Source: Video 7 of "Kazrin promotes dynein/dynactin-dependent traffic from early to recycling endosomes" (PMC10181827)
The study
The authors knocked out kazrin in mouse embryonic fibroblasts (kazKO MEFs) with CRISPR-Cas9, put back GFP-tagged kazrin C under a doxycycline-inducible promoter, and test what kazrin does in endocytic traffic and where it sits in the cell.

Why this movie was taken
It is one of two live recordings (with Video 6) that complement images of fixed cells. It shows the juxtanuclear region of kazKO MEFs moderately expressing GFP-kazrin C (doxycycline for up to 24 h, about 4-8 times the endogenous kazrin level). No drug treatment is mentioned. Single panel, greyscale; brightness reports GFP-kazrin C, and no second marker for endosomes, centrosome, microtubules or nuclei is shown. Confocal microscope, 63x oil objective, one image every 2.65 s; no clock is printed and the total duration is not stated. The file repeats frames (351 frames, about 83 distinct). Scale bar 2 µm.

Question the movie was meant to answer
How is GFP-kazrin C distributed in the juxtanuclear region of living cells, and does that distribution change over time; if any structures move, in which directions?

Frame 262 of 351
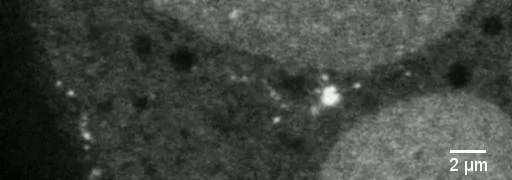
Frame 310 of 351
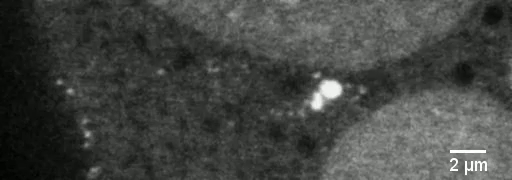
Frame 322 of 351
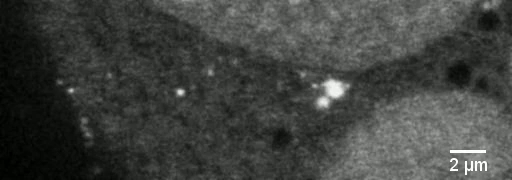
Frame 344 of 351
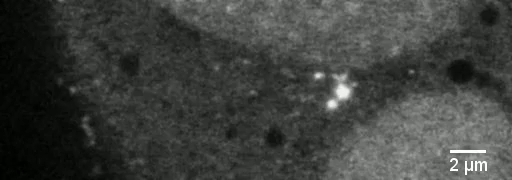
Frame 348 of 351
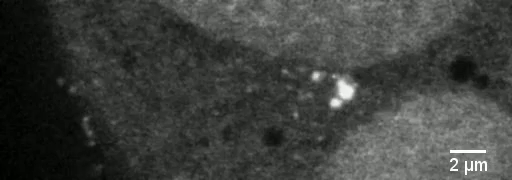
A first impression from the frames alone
A second kazrin lobe matures nearly in place from a faint tail and then stays paired with the core at about 1 µm. Seen: a hazy tail leaves the compact body (238-258), condenses into a bead (262-268), brightens into a bridged lobe (278-310), rounds up (318) and stays about 1 µm from the core through the dimming at 322-328 and the recovery. No bright precursor is seen arriving. Inference: this looks like growth or maturation at a preferred site, not docking of a preformed endosome. Candidates are a recycling-endosome subdomain fed by small carriers, kazrin recruited to a second pericentrosomal site (a centriole-pair-like arrangement), or a condensate growing beside another without coalescing. Two touching liquid drops would be expected to fuse, so persistence as a pair argues for membrane, a scaffold or a gel-like state. Material rising into focus is the main alternative.

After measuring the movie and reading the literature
Kazrin cluster shows a lasting side lobe
In one cell, a bright cluster of kazrin protein beside the nucleus shows a second bead that stays about 1 micrometre away and moves with it, but the cluster had a bump on that side earlier, contains more than two beads, and what produced the new one cannot be told from this movie.

What cannot be settled comes first. This is one lobe, in one overexpressing cell, in one movie. There is no depth information and no second marker, and brightness is clipped. A search for carriers feeding the lobe found no net inward movement: 19 inward and 16 outward links against 17.7±2.4 by shuffle (p=0.38), and no clear rise of puncta on that side during growth. Injected carriers show that three would usually be detected, but one would not. Growth in place is therefore neither shown nor excluded.

The lobe itself is seen. A bead lower-left of the core rises from 115 to 146 to 211 on three consecutive images at nearly one place, forms a bridged lobe, and is a resolved body from about frame 313. Over the last five images core and lobe move 0.6-0.75 µm together at 0.9-1.1 µm spacing, while nuclear edges stay nearly still and a nearby vesicle moves the other way. A physical link is the natural inference.

Three parts of the description need correction. Spacing runs from 1.2 µm at birth to 0.7-0.9 µm while bridged and about 1.1 µm when rounded. A shoulder was already on that side at frames 168-219, and faded at 245-253 before the lobe came up. And at least two other spots belong to the same body when it is dim, so it is not simply a pair.

The favoured reading, at even odds, is that an existing multi-part body reorganised or tilted and a sub-body became visible. Just before the lobe appears the core alone dims while cell-edge spots hold. Against this, total body signal later rises well above its earlier level and the lobe-to-core ratio tends upward with overlapping ranges, so real gain of kazrin remains the main rival. One upper bead joined the core around frame 291, in projection; that shows apparent incorporation of a focus once, at a different site. The dimming at 326-334 is a whole-field change, so persistence through it does not test whether the body is gel, membrane or liquid.

The source paper reports one or two bright pericentrin-positive foci, shows two GFP foci on two pericentrin foci, and describes small foci moving to and from them. It uses an earlier part of this movie for an incoming focus. What remains is a single live example of a second body becoming resolved and travelling with the first. The other time-lapse opened has no such body to compare.

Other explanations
Real gain of kazrin at the site, from carriers or cytosol (about 30%). For: total signal rises; the bead's largest step (3,200 units) equals about two median puncta (1,530; n=72 detections in repeated images), so little would be needed; one upper bead joins the core at about frame 291 (1 event), in projection; puncta line up near the lobe by eye at 284-313. Against: no puncta enrichment clearly specific to the growth period and no net inward movement above shuffle. A check makes three steady carriers unlikely but not one or two.

Core material moved sideways (about 15%). For: earlier shoulder and bridge. Against: no core loss seen, but the core is clipped.

Preformed body docking (about 5%). For: the bead is first at 1.2 µm, then 0.7-0.9 µm. Against: it brightens over three images at one place.

Whole-field focus jump: not supported for the birth (edge spots and nuclear edges hold); likely for the dimming at 326-334 (left edge 56 to 76 px, nuclear-edge gradient 17 to 9). So survival through that dimming is no test of material state.

Gel, membrane or scaffold from non-merging: untested. Two centriole/PCM foci: compatible with about 1 µm spacing, untested.

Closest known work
Nearest: PMC10181827 (source, opened): same protein, cells and movie; one or two pericentrin-positive foci in fixed cells and foci moving to and from them. Left as new: one live example in which a second body becomes resolved and co-moves with the first.

PMC5918241 (opened): interphase PCM foci more than 1.5 µm apart counted as split (about 10% of cells). Same: scale of paired bodies. Differs: no kazrin or endosomes.

PMC9307276 (opened): dynein gathers small PCM clusters into one compact body. Same: a body built from clusters. Differs: cells without centrioles, PCM proteins.

PMC8933627 (opened): Rab11 endosomes accumulate at the mother more than the daughter centriole. Same: preferred pericentriolar site. Differs: Rab11, pre-abscission cells.

PMC1896156 (abstract only): Hook2 and pericentrosomal aggresomes.

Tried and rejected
Carrier feeding as the leading explanation: dropped, because the by-eye alignment of puncta did not survive the direction and shuffle tests; the test catches three injected carriers in 7 of 8 runs but one in 0 of 8. Whole-field focus jump at lobe birth: not supported. Empty site before 238: rejected. Constant 1 µm spacing: rejected. Repeated frames: removed. Nucleus-2 shift of a check: discarded, the window held the bodies; edge-only check in a check. "No bright precursor" as evidence for in-place growth: not usable, since about two puncta would supply the largest step. Lobe growth curve after about frame 271: not used, brightness reaches the display ceiling.

